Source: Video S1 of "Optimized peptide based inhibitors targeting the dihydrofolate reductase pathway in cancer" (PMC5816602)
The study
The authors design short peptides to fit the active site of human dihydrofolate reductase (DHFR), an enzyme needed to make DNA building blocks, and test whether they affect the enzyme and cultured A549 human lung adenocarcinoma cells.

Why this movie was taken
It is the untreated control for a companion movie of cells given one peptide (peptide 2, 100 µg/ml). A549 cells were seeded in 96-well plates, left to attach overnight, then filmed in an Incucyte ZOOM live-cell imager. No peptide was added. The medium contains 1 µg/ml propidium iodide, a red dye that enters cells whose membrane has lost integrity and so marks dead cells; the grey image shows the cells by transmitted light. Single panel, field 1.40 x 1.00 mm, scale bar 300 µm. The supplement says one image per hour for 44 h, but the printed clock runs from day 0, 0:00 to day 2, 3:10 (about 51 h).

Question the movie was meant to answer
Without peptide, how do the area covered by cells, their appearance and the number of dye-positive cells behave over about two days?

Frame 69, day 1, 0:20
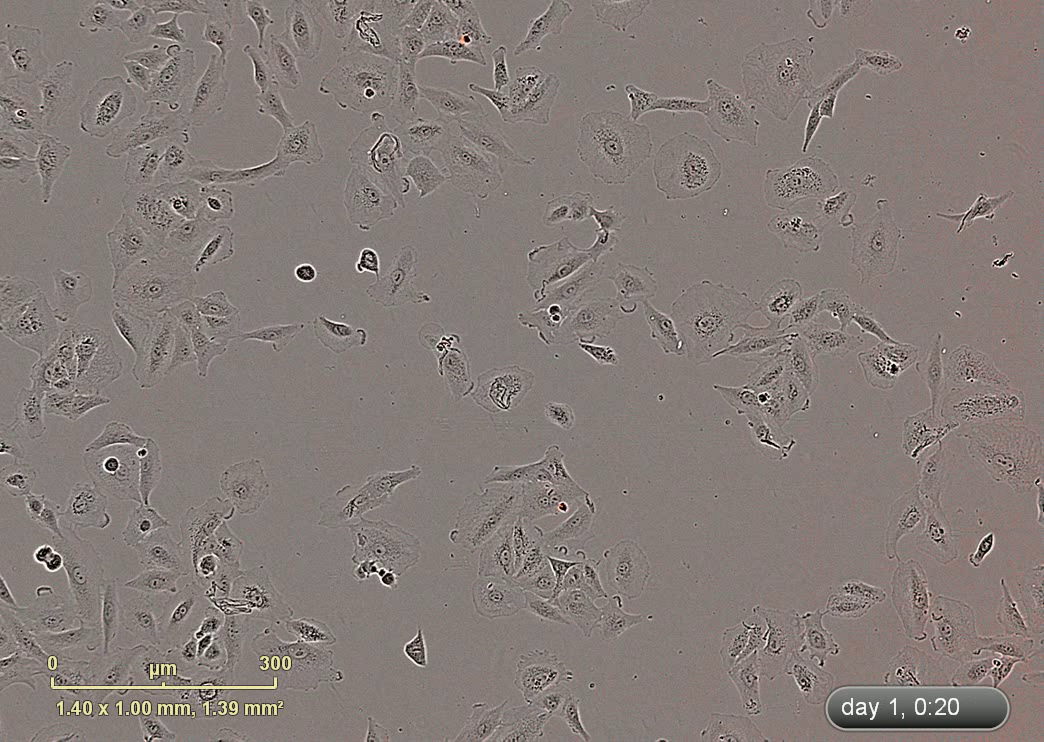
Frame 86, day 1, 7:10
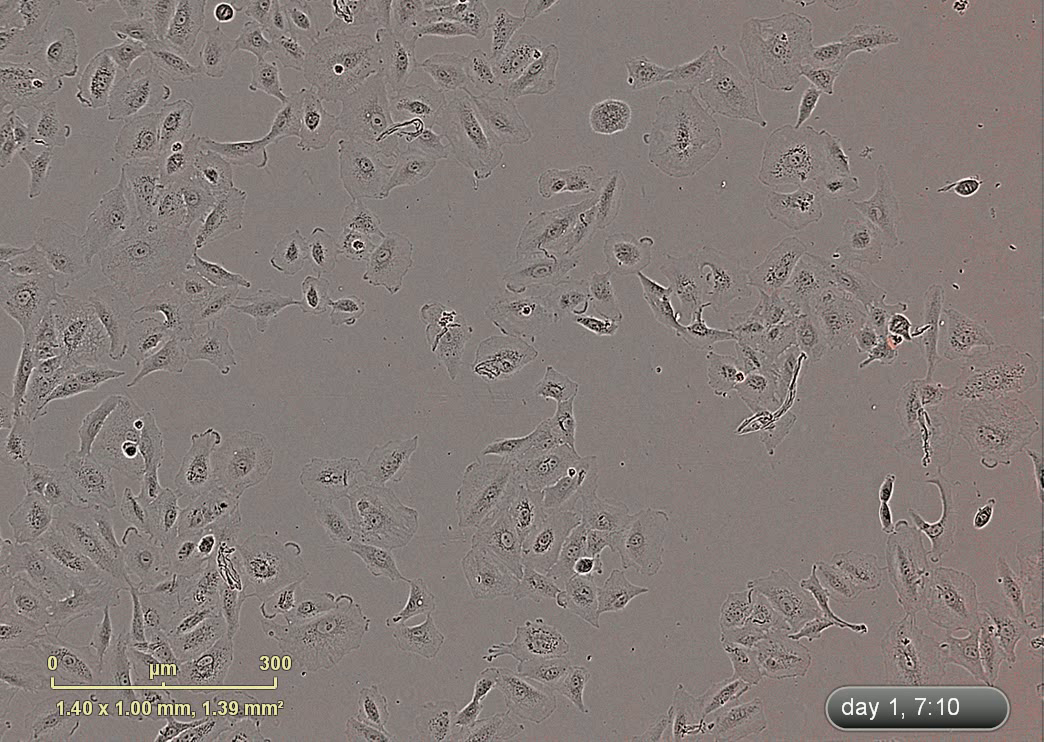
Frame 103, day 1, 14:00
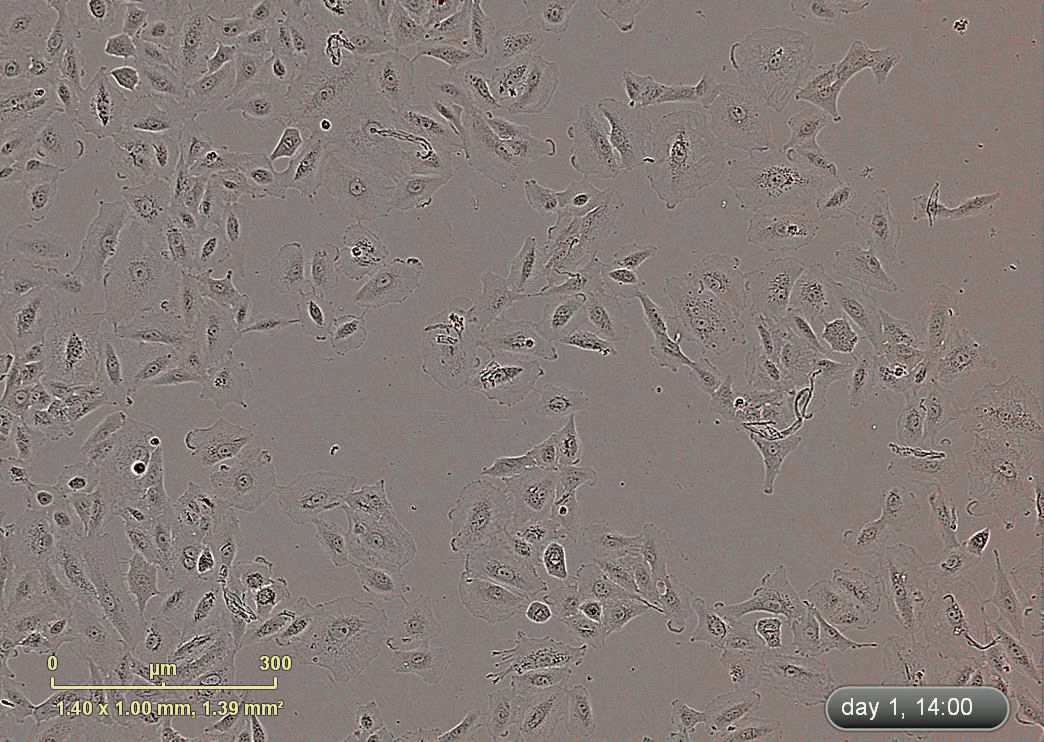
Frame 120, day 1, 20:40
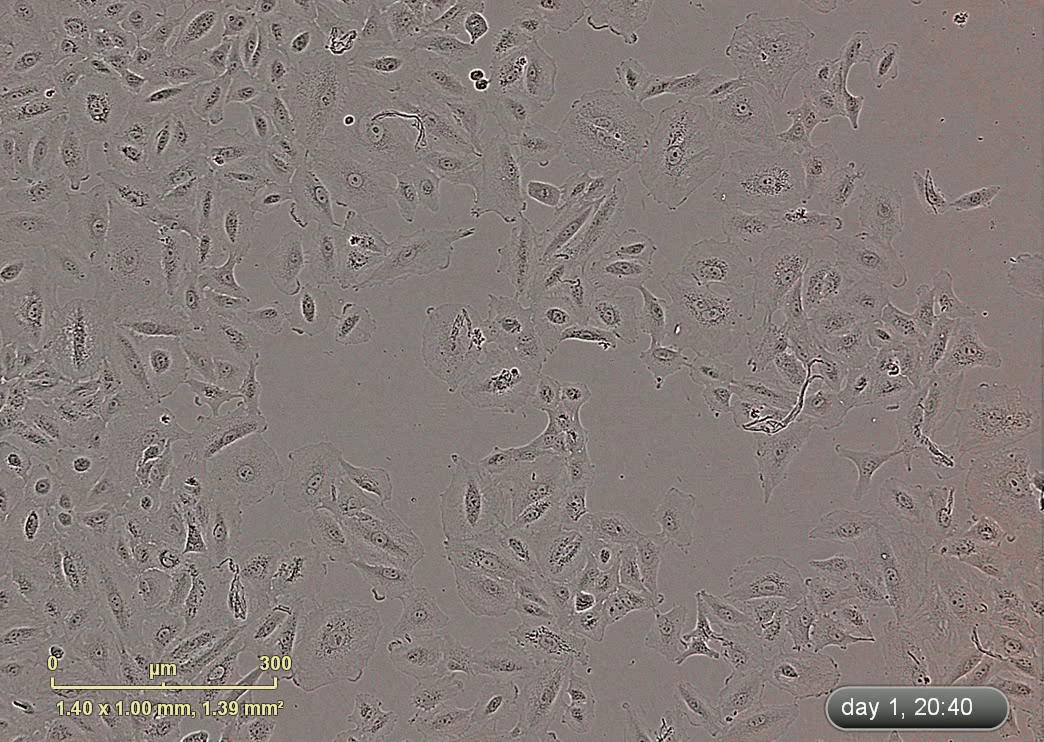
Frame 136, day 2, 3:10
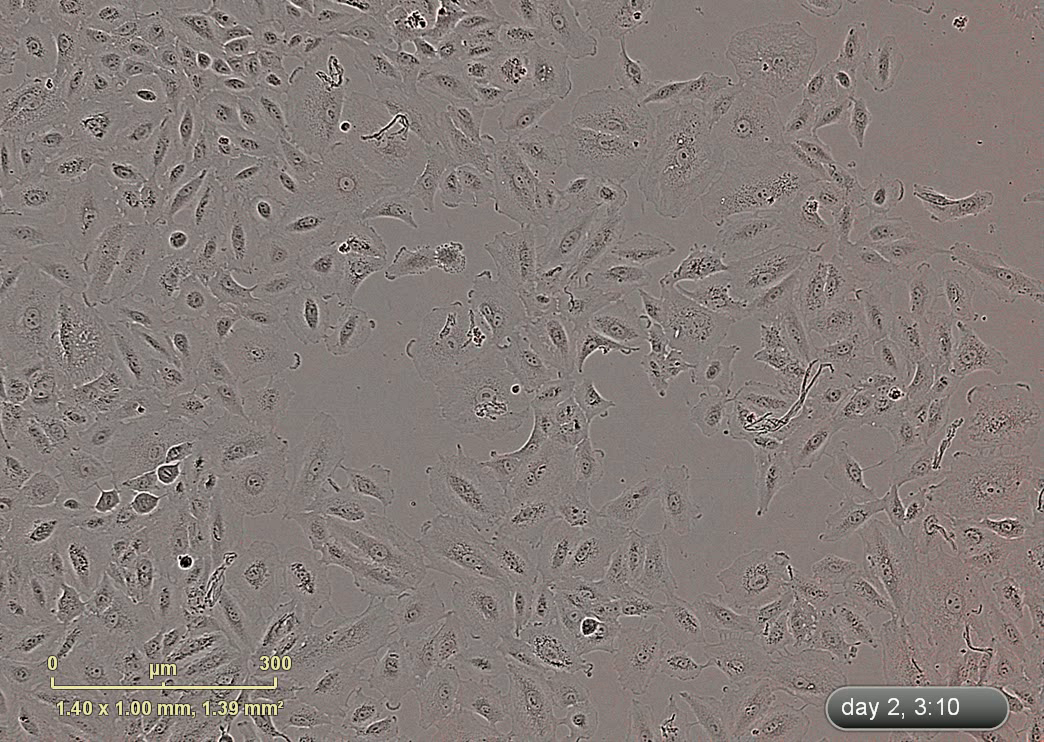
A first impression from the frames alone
Very large flat cells divide into three or more, possibly with incomplete final separation. The notes and frames show three oversized cells becoming large spheres and splitting into three or more lobes. In the last, one daughter border becomes hard to see by about 2 h later. All this occurs without drug. In other cancer cells polyploidy with extra centrosomes promotes multipolar division, and re-fusion of daughters would regenerate polyploid cells. The cause and the re-fusion are inference. A baseline of such divisions matters because a DHFR inhibitor could be wrongly credited with them.

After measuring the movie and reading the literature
Cell splits in three, rejoins, splits again
In one lineage of untreated lung cancer cells, a very large cell split into three, two of the three daughters appeared to merge into a two-nucleus cell, and about 18 hours later that merged cell itself split into three.

What could not be tested comes first: DNA content, spindle poles and membrane continuity have no marker in this movie, and the peptide movie has almost no divisions in the crops viewed. The cause is therefore inference, and the full sequence rests on one lineage.

The first reader saw three giant cells dividing into three or more in an untreated A549 culture. The divisions are real, but two of the three belong to one lineage. I found four multipolar divisions among about 69 detected, one of them cut by the top edge.

In the key lineage, a large flat cell with one nucleus, visible from the first frame, rounds up at day 1 5:40 and is three daughters at 6:00. Between 8:00 and 10:00 two of them come together; their border disappears and two nuclei settle side by side in one outline. The third daughter stays apart. After about 12 h both nuclei lose their outlines, the whole cell becomes one sphere and at day 2 0:00 it splits into three. The joint mitosis is the best evidence that the two daughters had become one cell. Two of the new daughters then lose their visible border, but the film ends about an hour later.

In the lower left another cell splits into four, and two daughters probably merge within about two hours. So merging is secure in one of four divisions, probable in two and not seen in one.

Several results speak against a general cycle. The lower-left merged cell did not divide again within about 25 h. Both founders had a single nucleus, so nothing shows that they came from a merger. Size does not decide the outcome: the three measured multipolar spheres were large, but so were four that divided in two. Whether daughters of ordinary divisions also merge was checked in only two cases, and they did not.

The source paper uses this movie only for confluence and dye counts; Figs 4, 5 and S8 show no divisions.

The pieces are known. In A549 controls, most multipolar divisions follow fusion, more often between siblings, described after bipolar division. Tripolar mitosis with failed cytokinesis yields polyploid cells in MCF10A. A 2010 paper on multipolar mitosis with incomplete cytokinesis could not be opened. What is left is a single untreated lineage in which merged daughters of one multipolar division undergo another: a new case of a known kind. Nuclear, tubulin and membrane reporters over four days would show how often it repeats.

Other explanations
1. Neighbours dividing at the same time: against, each sphere in events 1-3 is solitary and its lobes arise from one halo within one 20-30 min step; the neighbouring pair at f82-83 is accounted for separately. About 2%. In event 4 the sphere stage was not caught (f59 to f60), so this stays open there.
2. Anaphase blebs mistaken for lobes: against in events 1-3, each lobe becomes a spread daughter. It can mislead: a blebby sphere at f100 became one cell with several nuclear profiles, an apparent failed cytokinesis. About 3%.
3. Mere overlap of daughters in low contrast: against in event 2, the pair formed one sphere and no second cell was left behind (about 10%); open in event 1 and event 3 (about 40% each).
4. Stress from light or propidium iodide as the trigger: not excluded, no dye-free movie exists.
5. Merging with a non-sibling: against in event 2, the pair was followed from the same division. About 5%.

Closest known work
Nearest opened: PMC9560164, single-cell tracking of A549 including scrambled-siRNA controls. Same: 79.4% of control multipolar divisions followed cell fusion, fusion was more frequent between siblings, and the sequence named is bipolar division, sibling fusion, multipolar division. Differs: in the passages read the siblings that fuse come from a bipolar division; here they come from a multipolar one. Survival of multipolar progeny there was 3.2-3.6%.
PMC13325660 (opened in passages): spontaneous tripolar mitosis in MCF10A at about 1-2%, with polyploid progeny from cytokinesis failure during or after tripolar mitosis. Same first half; a repeat in the same lineage was not in the passages read.
PMC13267767 (opened): HCT116 after induced genome doubling, including repeated multipolar segregation; followed by nuclei.
PMC6721694 (opened): heat stress; cytokinesis failure and fusion lead to multipolar divisions; rarer in controls.
PMC6039982 (opened): A549 under yessotoxin, multipolar divisions.
PMC9957731 (opened in passages): multipolar endomitosis in giant cells.
Gisselsson 2010, 'Generation of trisomies in cancer cells by multipolar mitosis and incomplete cytokinesis' (PMC2996656): seen only as a citation, could not be opened; its title covers the first half.
Left as new: one untreated lineage in which merged daughters of a three-way division divide in three again.

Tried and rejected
Event 1 was lost to the scale-bar mask of the detector and was measured by a hand-placed search. Sphere size as a sufficient predictor was rejected: 4 of 7 large spheres divided in two. Possible re-merging after two-way divisions was checked at f89 and f101: the daughters stayed two bodies; the other two-way divisions were not followed for merging, so how often merging follows ordinary division here is unknown. Event 1's wide cell gave no second mitosis by f135. S2 as a comparison was rejected for lack of divisions. Red signal was judged by eye, not measured.

